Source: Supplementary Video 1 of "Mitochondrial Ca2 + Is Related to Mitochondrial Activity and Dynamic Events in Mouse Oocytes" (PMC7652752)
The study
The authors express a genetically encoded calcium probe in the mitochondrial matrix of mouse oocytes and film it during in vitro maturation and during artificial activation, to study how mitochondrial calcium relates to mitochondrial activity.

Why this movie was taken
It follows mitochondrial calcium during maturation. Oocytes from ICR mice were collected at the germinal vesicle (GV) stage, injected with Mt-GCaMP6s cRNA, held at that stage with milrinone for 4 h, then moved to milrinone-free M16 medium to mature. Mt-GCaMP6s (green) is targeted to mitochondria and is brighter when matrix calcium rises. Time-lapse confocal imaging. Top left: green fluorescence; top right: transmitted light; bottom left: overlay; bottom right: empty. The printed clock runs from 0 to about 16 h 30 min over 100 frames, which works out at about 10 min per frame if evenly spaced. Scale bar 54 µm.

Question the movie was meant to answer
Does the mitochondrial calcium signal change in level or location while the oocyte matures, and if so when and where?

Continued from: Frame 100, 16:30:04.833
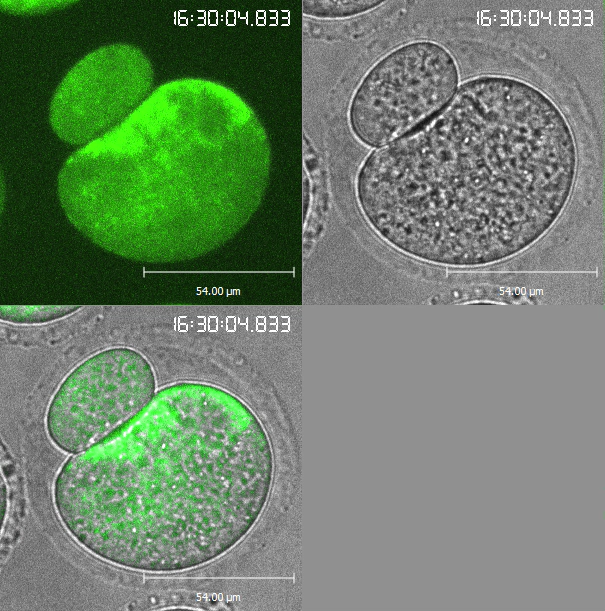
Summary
Meiotic resumption depends on CDK1 activity, which is expected to rise when milrinone washout lets cAMP fall. The oocyte starts with an intact nucleus ringed by mitochondria. The nucleolus disappears between 40 and 50 min, so nuclear breakdown probably falls there. The mitochondrial ring persists and condenses around a dark central zone, presumably the meiosis I spindle, compacting by 6 h 20 min and rounding by 9 h. In other mouse oocytes, mitochondria likewise encircle this spindle and its surrounding layer of vesicles [PMC6959240]; microtubule motors probably drive the clustering here.

At 9 h 10 min the cortex indents, and by 9 h 50 min a large polar body has formed. Most bright mitochondria stay in the oocyte, then move to the cortex beside the polar body, forming a nearly continuous layer by 12 h 10 min. They enclose a presumed meiosis II spindle zone by 13 h 30 min, and this enclosure opens after 15 h 20 min. With no second division or re-formed nucleus visible, the oocyte probably ends in metaphase II arrest.

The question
Partly. The Mt-GCaMP6s signal changes in both level and location. Its displayed level rises gradually from the first frames, without a jump at nuclear breakdown: diffuse signal above background climbs more than threefold by 4 h 10 min, about fourfold by 6 h 20 min, and little more by 9 h. Bright ring and haze rise in similar proportion from about 2 h to 4 h, and a neighbouring oocyte brightens as well, while transmitted light is steady. This fits probe build-up, or a cell-wide rise in matrix calcium, better than a gain confined to the clusters. A second, smaller rise from about 11 h to 14 h 20 min and a fall by 15 h are shared by the neighbours, the empty medium and the transmitted light, so they are probably largely illumination or detection. Its location shifts from a perinuclear ring (0 h), to a compact central mass (6 h 20 min to 9 h 10 min), to the cortex near the polar body (13 h 30 min and 16 h 30 min). No cell-wide transient appears, though ten-minute sampling could miss brief ones; the polar body alone brightens briefly at 14 h 20 min. Whether matrix calcium itself changes remains unresolved, because probe synthesis, mitochondrial packing, focus and display saturation could explain much of the pattern and there is no calcium-insensitive reference.

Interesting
First, the polar body is unusually large, and the mitochondrial mass never clearly reached the cortex before division. Incomplete spindle migration could explain both; I am moderately confident. In other mouse oocytes, impaired spindle migration after anaphase onset, or an overlong anaphase spindle, also gives large polar bodies, even from a spindle that starts near the cortex [PMC6168559]. Injection, milrinone holding or imaging might contribute. Labelling spindle, chromosomes and actin, with uninjected and unimaged controls, would test this.

Second, the oocyte keeps most bright mitochondria despite giving away so much cytoplasm. Active retention is plausible, since the lobe is already sparse at 9 h 10 min, but the low calcium or poor focus of polar-body mitochondria could mimic it. Three-dimensional imaging with a calcium-insensitive matrix marker would measure partitioning; disrupting actin or microtubules after anaphase onset would test mechanism.

Third, diffuse signal fills both oocyte and polar body, even where bright clusters are absent, and early on it grows nearly in step with the ring. Untargeted probe or dispersed mitochondria could cause it; I cannot choose. If cytosolic probe contributes, part of the signal is not matrix calcium. Colocalisation with a mitochondrial marker, uninjected controls and uniporter inhibition would help separate these.

